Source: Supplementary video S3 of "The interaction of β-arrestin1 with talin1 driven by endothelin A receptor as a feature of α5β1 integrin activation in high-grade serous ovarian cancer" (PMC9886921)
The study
The authors test whether endothelin-1 (ET-1), acting through its receptor ETAR, affects integrin activity and the behaviour of ovarian cancer cells. In this assay one cancer-cell spheroid is placed on a monolayer of human primary mesothelial cells grown on fibronectin and filmed live.

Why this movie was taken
It is the ambrisentan-only condition (AMB, an ETAR antagonist, 1 µM, no added ET-1) in a series that also has untreated, ET-1 and other inhibitor conditions. Single panel: transmitted light overlaid with magenta fluorescence, probably the mesothelial-cell label (PKH26 or CellTracker Deep Red); the cancer cells are not described as labelled. The large dark mass is the spheroid. Unsure: the spheroid cells (patient-derived OV.GEM#20, or the SKOV3 or OVCA433 lines) and therefore the microscope. Methods give imaging every 30 min for 24 h, but the file has 25 frames, so the frame interval is uncertain. No clock or scale bar is visible.

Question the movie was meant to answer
With ambrisentan alone, what happens over time to the spheroid and to the mesothelial layer beneath and around it?

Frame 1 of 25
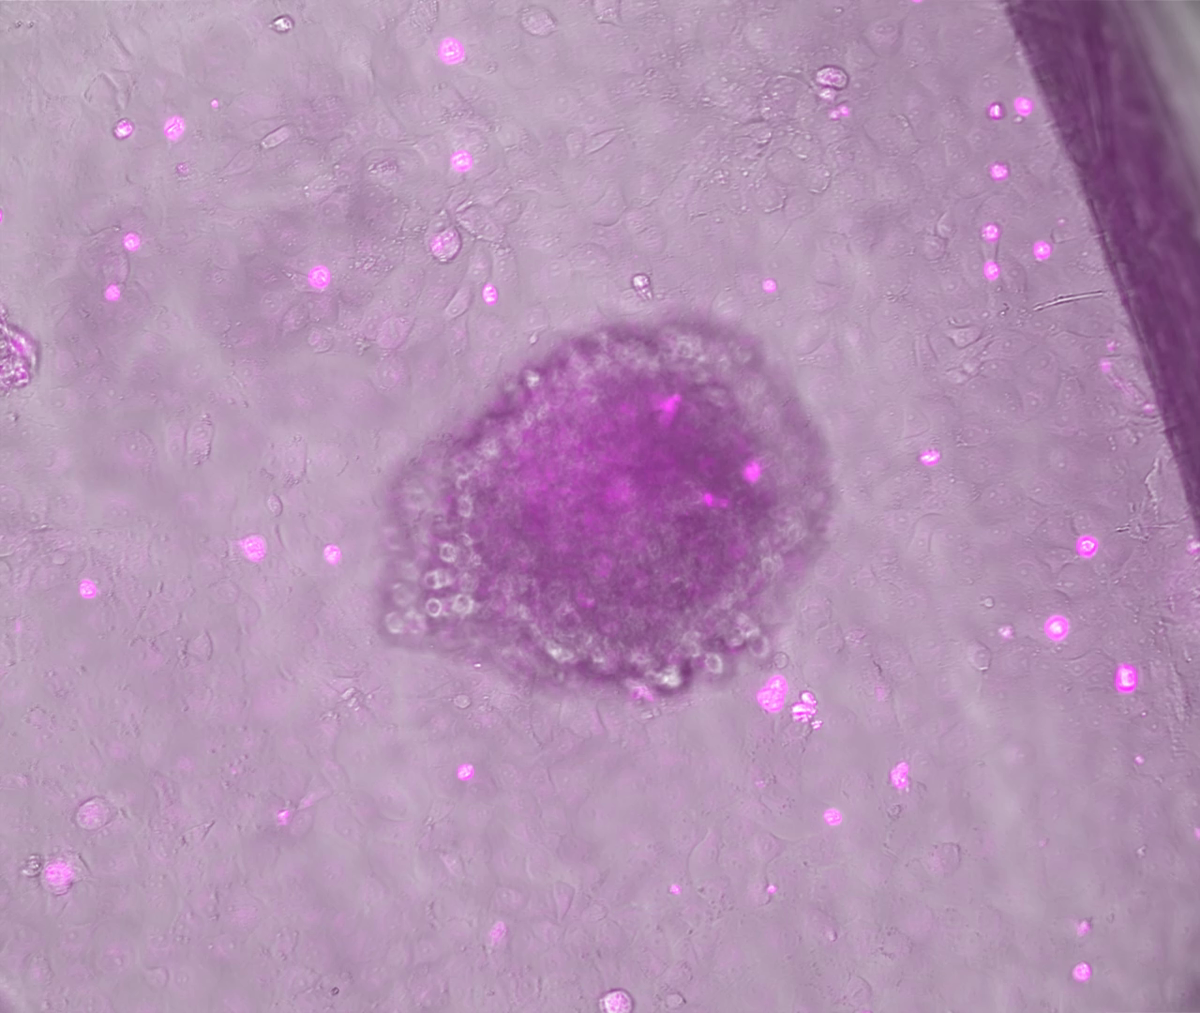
The spheroid is a cluster of ovarian cancer cells resting on a mesothelial sheet like the one lining the peritoneum, a model of the first step of metastatic implantation. In other work, clearance of the sheet depends on integrin binding to matrix and on actomyosin force (PMC8337086), and α5β1 and talin-1 support cancer-cell adhesion to mesothelium (PMC10804625). There it is scored as a label-free gap under the spheroid, so the mesothelium beneath matters as much as any outgrowth. ETAR is a G-protein-coupled receptor that may feed into integrin activation. Primary mesothelial cells also make ET-1 and carry ETAR (PMC8672058), so ambrisentan without added ET-1 tests what both cell types do when their own ET-1 cannot act through ETAR.

For now the spheroid appears to be sitting on the layer rather than invading it: it is thick enough to block light, its rim lies partly out of focus, and its edge cells are still round, with no flat cells fanning outward. The surrounding mesothelium looks largely continuous, its flat cells only faintly labelled, and no cleared zone borders the spheroid, though its opacity hides the contact beneath. The brightest cells are small and round, probably poorly attached or dying mesothelial cells that concentrate dye. The haze over the spheroid could come from mesothelial cells beneath, transferred dye, autofluorescence or the overlay on a dark object, so it cannot yet report clearance.

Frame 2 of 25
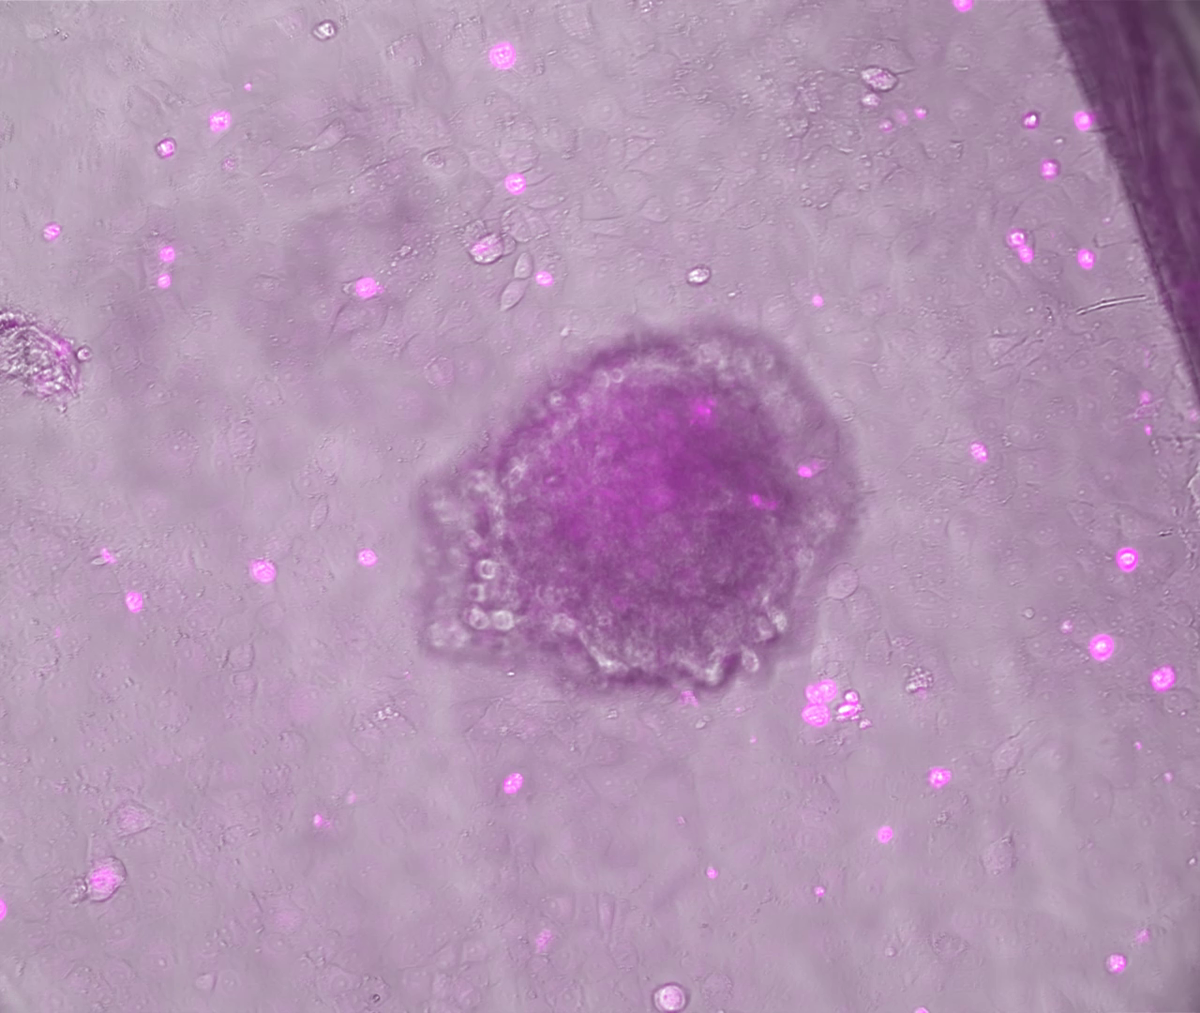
The spheroid is still holding together rather than spreading. Taking the sheet as reference, because the whole field moved between frames, its outline has shifted only slightly and its overall width has hardly changed. The edge cells have rearranged, most clearly along the lower rim, but they remain round and send out no flat sheet of cells. Such small movements fit cells pulling on their neighbours, or a loosely attached cluster settling; neither requires traction on fibronectin yet.

The mesothelium still reaches the visible spheroid border without a cleared rim. Its bright round cells are not all inert: two near the well edge have come closer together, so some are probably loosely attached or motile. Within the spheroid's outline, labelled spots have changed shape and spacing, one gaining a short tail, which suggests mesothelial cells moving over, in or beneath it, though depth is unresolved. One interval is too short to credit ambrisentan with the lack of spreading.

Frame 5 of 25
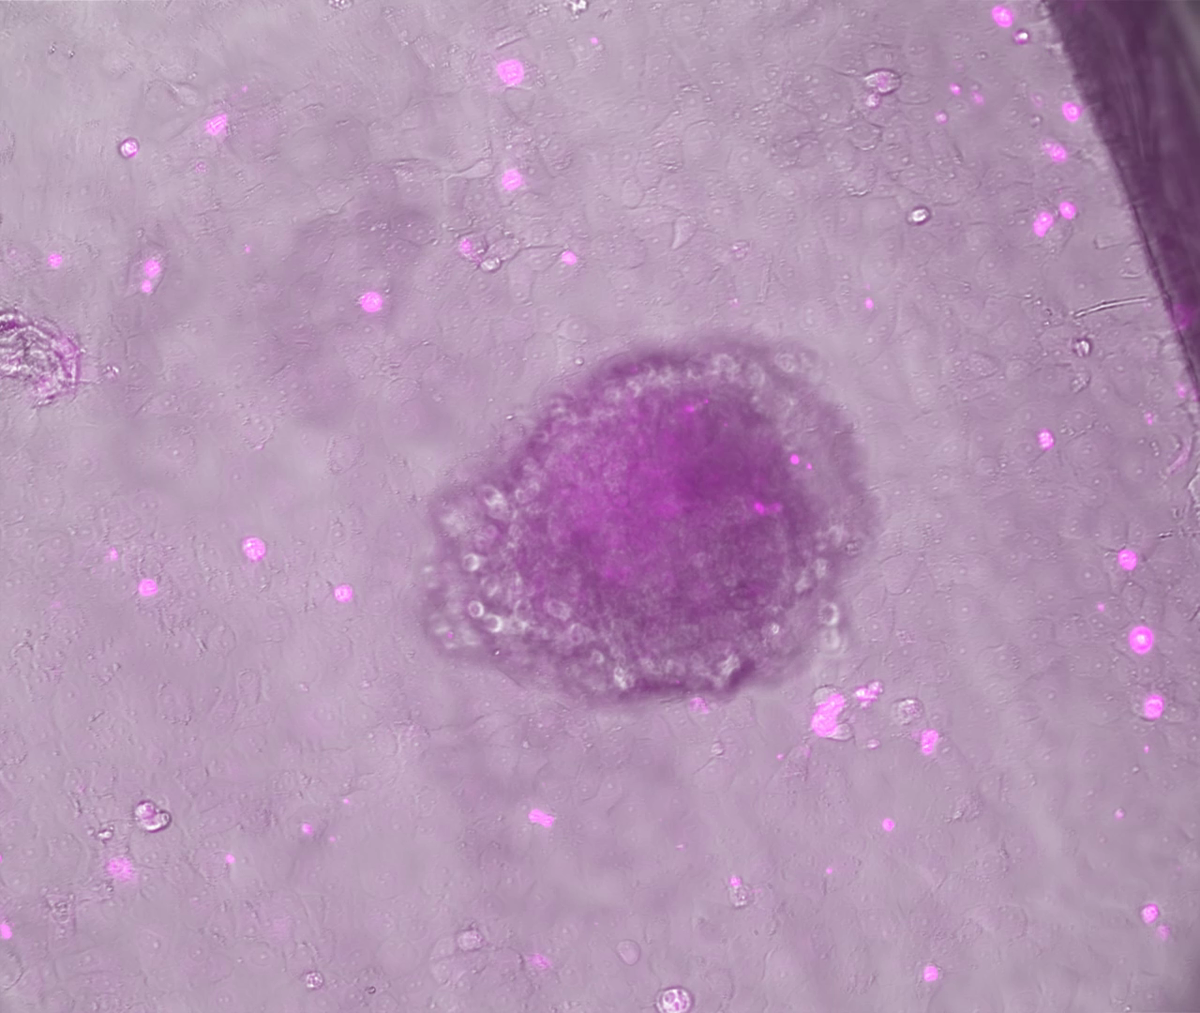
The spheroid stays cohesive, rearranging at its surface without spreading. Its breadth has barely changed over three intervals, and it has shifted as a unit by about 3% of its breadth relative to the sheet, as a loosely held cluster might. At the edge nearest the labelled cell clump, a bright round cell emerges and is then joined by a second; they could be cells loosening, dividing or coming into focus. Neither flattens, so the rim shows no sign yet of strong pulling on fibronectin.

The mesothelial sheet still reaches the spheroid, with flat cells and faint nuclei beside the rim and no cleared zone. Many of the brightest cells change position between frames: the two near the well edge touch and are joined by a third, and the clump beside the spheroid went from rounded to irregular, probably re-adhering. Movement alone does not show that they are healthy, because loose or dying cells can be carried by motile mesothelial cells beneath them, and the brightly labelled area outside the spheroid is already shrinking. Absent clearance fits blocked autocrine ET-1 signalling, but slow attachment would look the same.

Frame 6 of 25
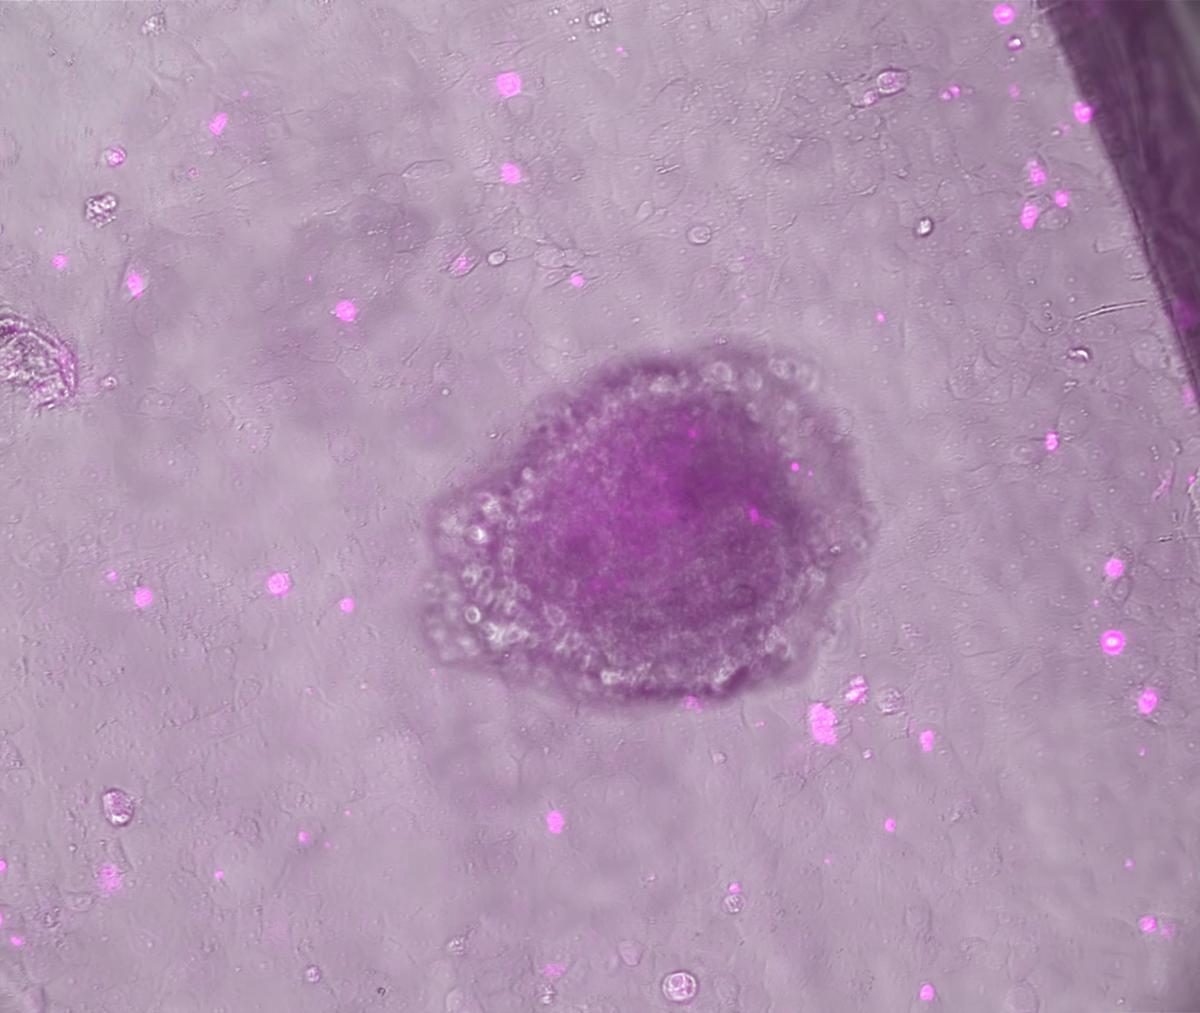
The spheroid is still cohesive and not invading. Its breadth is unchanged, its rim cells remain round, and the two bright round cells on the edge nearest the labelled clump are no longer distinct. They were probably drawn back into the cluster or left the focal plane; neither visibly spread onto the sheet, so they were not the start of outgrowth.

The mesothelium stays continuous, with flat, nucleated cells up to the visible rim. The brightly labelled cells above or within it travel in different directions, one toward the spheroid and another away from it, which indicates individual motility or loose attachment rather than a sheet being pushed outward. The labelled clump has become compact again and lost its irregular extension, so my earlier reading of re-adhesion now looks weak. Weak traction under ETAR blockade remains possible, but this movie alone cannot separate it from slow attachment.

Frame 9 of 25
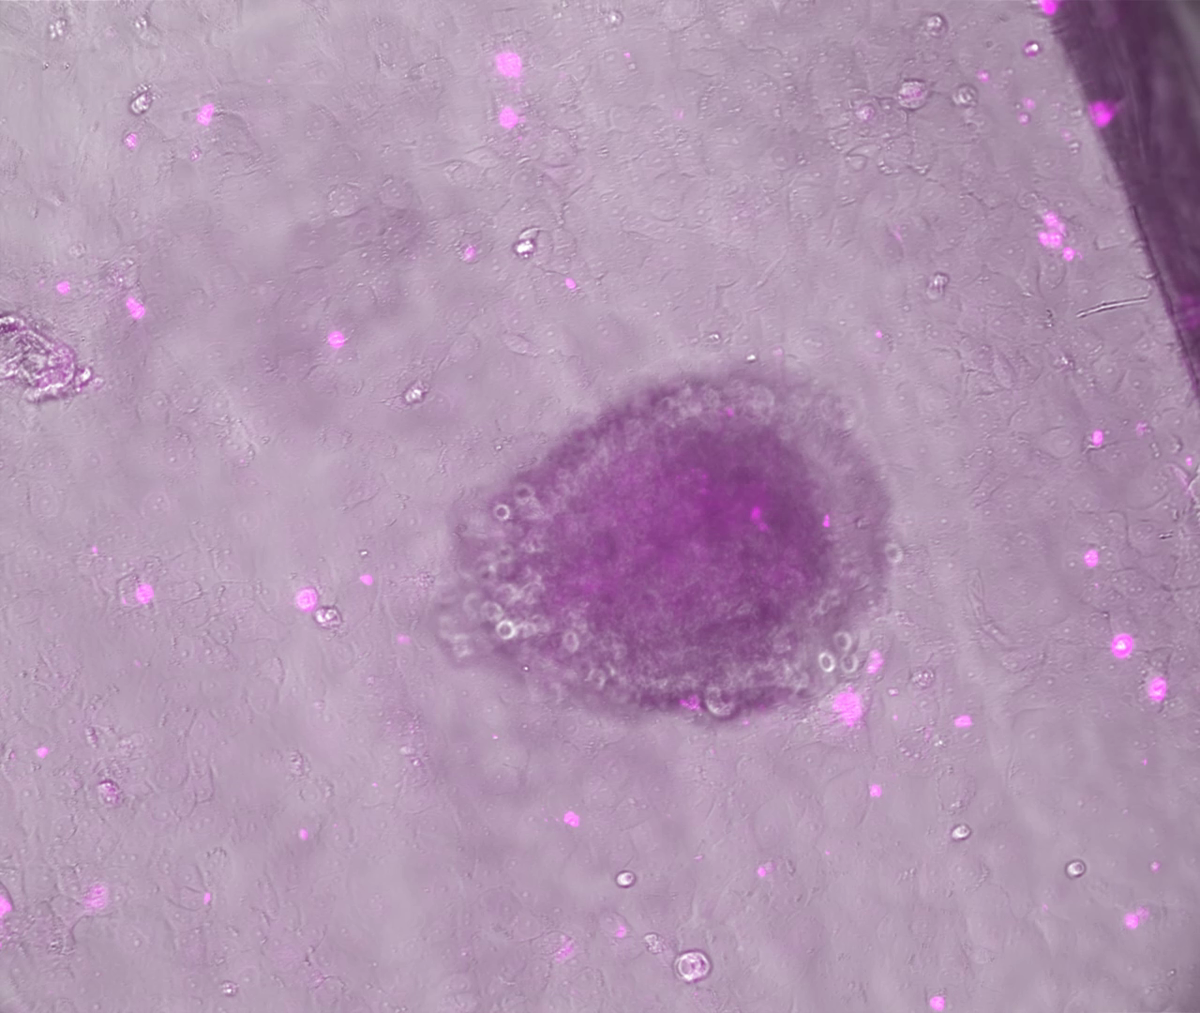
The spheroid is sliding over the mesothelium as one body rather than spreading. Its centre has moved by about 7% of its breadth, toward the labelled clump and the well edge, so its upper border and the upper corner of its tapered end drew in while the lower and far borders advanced. Its footprint shrank by only about 4% and its dense core kept its shape, so cell–cell adhesion and cortical tension probably hold it together with slight contraction. One labelled spot over the core and another at the lower rim stayed almost in place as the cluster passed, so both are probably mesothelial cells in the layer beneath; a third moved farther than the cluster. The slide could be drift, tilting or crawling by hidden cells at the base.

Round cells have reappeared at the edge nearest the labelled clump, building to a group of three. This weakens my earlier suggestion that the first pair was drawn back: this edge probably holds loosely attached cells that move in and out of focus. None has flattened.

The mesothelium still reaches the visible rim with no cleared zone. Labelled cells near the well edge have gathered into a tight group, and the beside-spheroid clump has become irregular again, without coordinated retreat of the sheet.

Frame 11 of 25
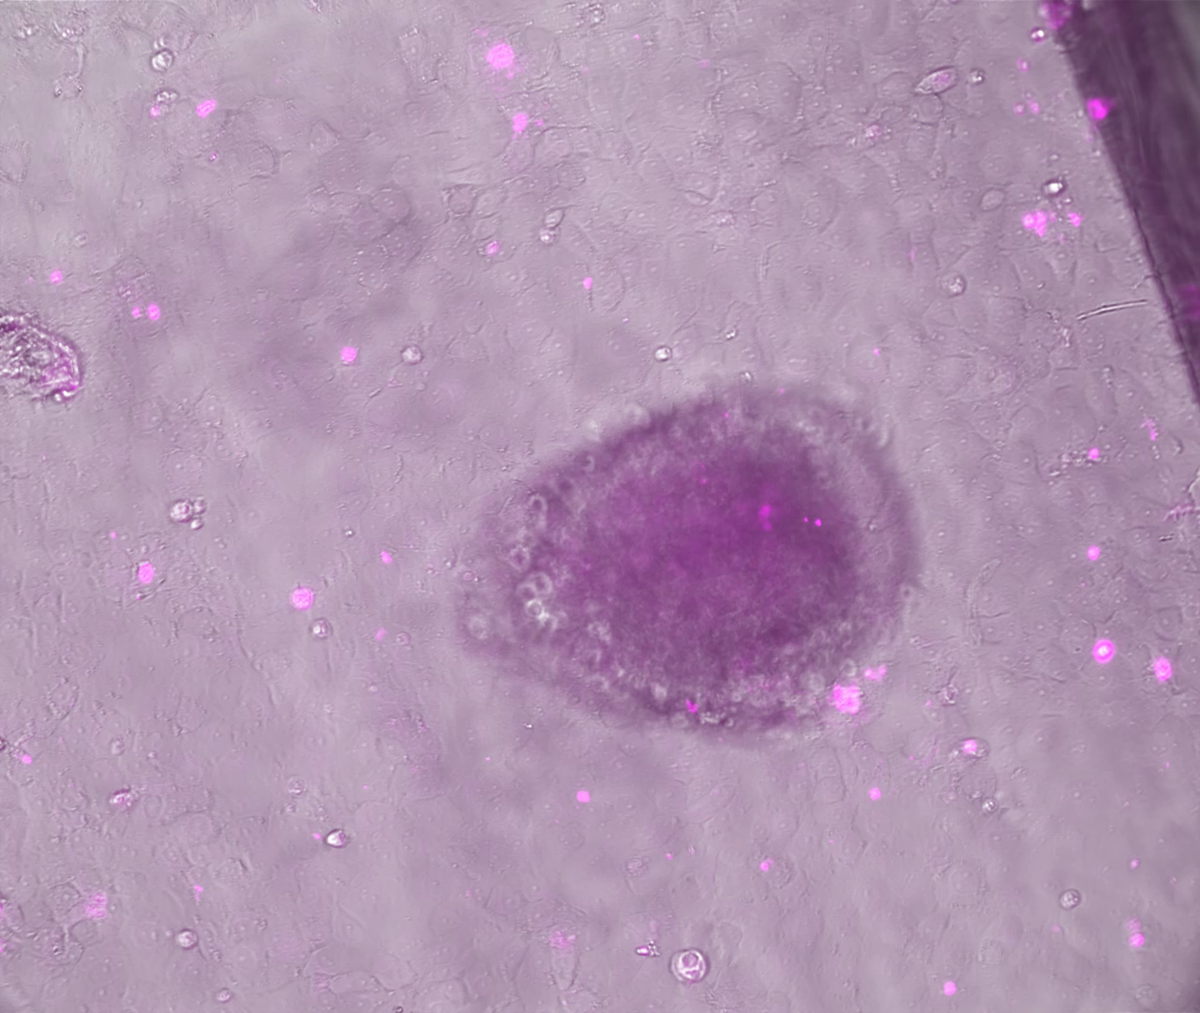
The spheroid is behaving as one cohesive body that keeps sliding over the mesothelium without spreading. It moved about 5% of its breadth toward the well edge, mostly in the first step, with its breadth unchanged, and its rim reached the labelled clump. The clump itself and a labelled spot under the lower rim barely moved, so the cluster is advancing against them. This strengthens the view that some spots are mesothelial cells in the layer beneath, and it shows that the layer is not being dragged along. Sliding without flattening fits weak or short-lived integrin–fibronectin bonds, but passive drift or crawling by hidden basal cells would look the same.

The three round cells near the clump lost definition and then disappeared, and a large round cell on the lower rim gave way to granular texture; refocusing, reabsorption or breakdown could explain either. None visibly spread onto the sheet.

The mesothelium still meets the visible rim without a cleared zone. Away from the spheroid, the tight group near the well edge has come apart into smaller labelled pieces, probably by fragmentation, and a rounded cell appears to have become spindle-shaped, probably re-adhering. These look like individual movements, with no coordinated retreat.

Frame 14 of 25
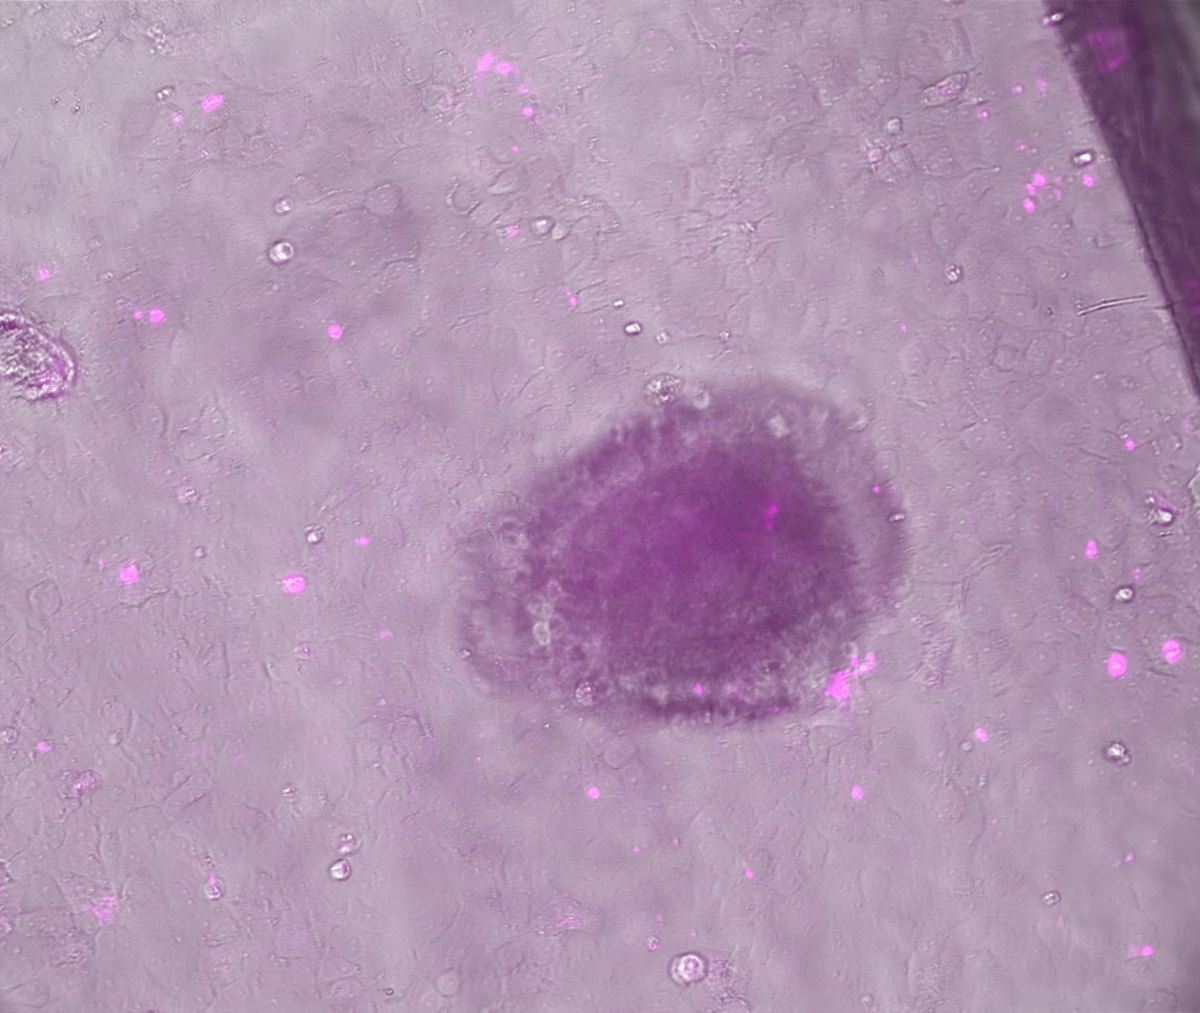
The spheroid is reshaping while its cells stay joined, and it is still not spreading as a sheet. Its tapered end has become blunter and its lower shoulder fuller, mainly early in the interval, while the opposite border has drawn back slightly. Last interval's slide toward the well edge has therefore not continued, which makes directed migration less likely. Cells probably rearranged under cortical tension, although settling or tilting could contribute.

A small labelled body moved steadily outward to the rim while another near the core stayed almost in place, so at least the first is mobile, perhaps a mesothelial cell or dyed fragment. Granular, unlabelled cells became distinct on the upper and lower rims; they may be loosening or dying, and none flattens.

The mesothelium still reaches the visible rim, including elongated cells beside it, with no cleared zone. This fits weak traction under ETAR blockade, but the contact beneath remains hidden.

